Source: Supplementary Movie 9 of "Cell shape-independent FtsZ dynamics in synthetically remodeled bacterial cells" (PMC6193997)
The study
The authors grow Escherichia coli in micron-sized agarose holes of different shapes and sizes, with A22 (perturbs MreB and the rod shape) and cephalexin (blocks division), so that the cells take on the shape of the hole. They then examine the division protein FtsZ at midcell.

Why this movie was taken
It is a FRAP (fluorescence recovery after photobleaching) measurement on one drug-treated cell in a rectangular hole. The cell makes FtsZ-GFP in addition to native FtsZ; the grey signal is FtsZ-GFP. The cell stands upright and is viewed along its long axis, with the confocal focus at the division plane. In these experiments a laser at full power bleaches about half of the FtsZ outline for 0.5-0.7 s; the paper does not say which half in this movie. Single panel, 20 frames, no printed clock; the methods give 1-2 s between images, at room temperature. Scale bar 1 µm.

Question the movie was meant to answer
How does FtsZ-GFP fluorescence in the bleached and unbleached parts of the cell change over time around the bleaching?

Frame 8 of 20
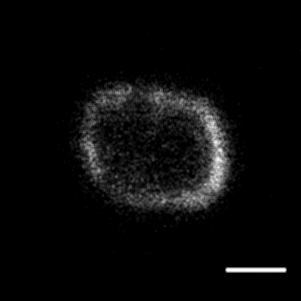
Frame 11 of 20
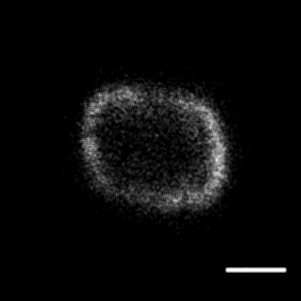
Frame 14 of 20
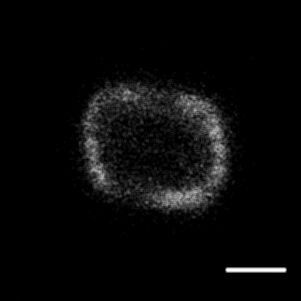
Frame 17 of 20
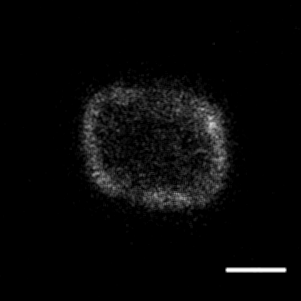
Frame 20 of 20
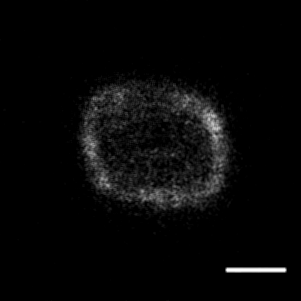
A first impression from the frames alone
A lasting depleted stretch opens in the ring and becomes dimmer than the bleached wall beside it. This stretch is bright in frame 1 and its unbleached part is bright in frames 2-5. From about frame 8 a gap appears, widens into the unbleached half and persists to frame 20, while the neighbouring refilled wall is brighter. Mixing of bleached and bright subunits of equal density cannot make unbleached wall darker than bleached wall, so local FtsZ amount or focus must have changed. Filament departure or disassembly is the leading guess. Laser damage at the bleach edge or tilt of this wall out of focus are alternatives.

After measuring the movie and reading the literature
Division ring thins locally while renewing after bleaching
In one bacterium, after half of its FtsZ division ring was bleached, a third-of-a-micron stretch of the unbleached half became for several seconds dimmer than the refilled wall beside it; the most likely but untested cause is the ring's ordinary patchy turnover.

What could not be tested comes first. The set holds one FRAP movie of one cell, with one pre-bleach frame, no membrane dye and no z-stack. The cause of the gap therefore stays inferred.

FtsZ forms a patchy ring of short treadmilling bundles under the membrane. Here the left half of a rectangular ring is bleached between frames 1 and 2, and subunits then exchange with the cytoplasm.

What is seen: a 0.35 um stretch of upper wall, clearly unbleached in frame 2 (119, against 17 next door), falls to 36-49 in frames 10-15 while the bleached neighbour reaches 54-77. The neighbour is brighter in 6 of 6 of those frames, by 21.5 +- 2.0, but by only 4.4 +- 2.0 in frames 16-20. The part that stays dark to the end is the edge piece, which the laser had already dimmed. "Lasting" is therefore right for the edge and wrong for the unbleached part. The minimum also shifts.

The reader's logic holds: exchange at equal density cannot make unbleached wall darker than bleached wall, so in-focus FtsZ must differ. A laser effect is not required. A second gap opens away from the edge, the lower bleach edge stays bright, and another unbleached stretch falls later. In 9 of 9 large cells without deliberate bleaching, sites lose as much FtsZ within 1-3 frames; in the four square cells this happens 3-18 times, against at most one in simulated static rings.

Several measurements go against this reading. The ring is unusually even before the bleach (spread 0.11) and patchy after (0.30-0.35), and none of the nine comparison cells starts so even (0.24-0.66). The comparison movies are slower and not confocal. Some printed 12 s stills look dim near the upper bleach edge (2 of 4 round cells by eye). The wall broadens slightly at the gap, so a small tilt is possible. The apparent shift is faster than treadmilling. I lowered ordinary turnover to about 70% and give focus and laser effects about 12-13% each.

The paper prints what appears to be this cell in Fig. 4e with the gap visible but unmentioned, and its half-ring averages hide it. The nearest paper I opened reported gaps forming and refilling in living Z rings of two other species in 2012. What is left is one unremarked example of a known behaviour, of low interest.

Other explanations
1. Small local tilt or focus change (about 13%). For: radial SD of the edge piece rises 7.0 to 8.3-8.7 px; unbleached piece briefly 8.3 in f14-16; ring total falls slowly. Against: neighbouring wall stays sharp, the unbleached piece returns to 7.0 px, the second gap does not broaden, and signal over +-22 px also falls 87 to 27. Decisive test (z-stack, membrane dye) unavailable.
2. Laser damage or local disassembly at the bleach edge (about 12%). For: site at the upper edge; even ring becoming patchy; dim upper region by eye in 2 of 4 round cells in Fig. 2a at 12 s (rows 3 and 4), and a dim notch near the upper edge of the full heart in Fig. 5d, though that notch is partly present before bleaching. Against: lower edge here stays bright; second gap lies away from the edge; minimum shifts; fully bleached wall refills beside it.
3. Mixing plus acquisition bleaching at constant density (about 3%). It predicts unbleached wall at least as bright; violated in 6 of 6 frames f10-15.
4. Noise or display scaling (about 2%). Inversion is many SEM and survives any monotone scale.
5. Cell rotation: drift <=2.5 px; fixed-cell FRAP in 3 of 3 cells of Supplementary Fig. 10 shows none.

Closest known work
Nearest: PMC3439403 (opened). 3D-SIM of B. subtilis and S. aureus Z rings; gaps of low FtsZ, and time-lapse at 5-10 s in which gaps form and refill. Same: a gap opens in a living Z ring. Differs: species, method, smaller gaps (118-200 nm), no half-ring bleach.
PMC6193997 (source, opened): same cell type, heterogeneous dynamic clusters; gap in the FRAP cell not remarked on.
PMC8079713 (opened): vertical B. subtilis cells, treadmilling and sparse filaments; no bleach-edge gap.
PMC5979038, PMC5603902: search openings only.
Left as new: only the unremarked detail that, in one half-bleached cell, unbleached wall was briefly dimmer than refilled wall. A search for laser-caused FtsZ gaps found nothing on point.

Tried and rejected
Radial width and +-22 px integration as a focus test: slight, partly transient broadening, not decisive. Hidden offset: none large. Gap position as a treadmilling track: confounded, no speed claimed. First contours in Movies 5 right and 7 fell inward at gaps; replaced by a smooth Fourier contour, which supersedes those counts and my earlier "by eye" use of Movie 2. With the earlier contour and strict criterion Movie 7 had no one-frame losses. Movie 2 counts come from processed SIM images with near-zero dips and no noise control, so they are weaker, and contours of two or three of its cells cross empty wall. Event counts in one cell may split a single event.

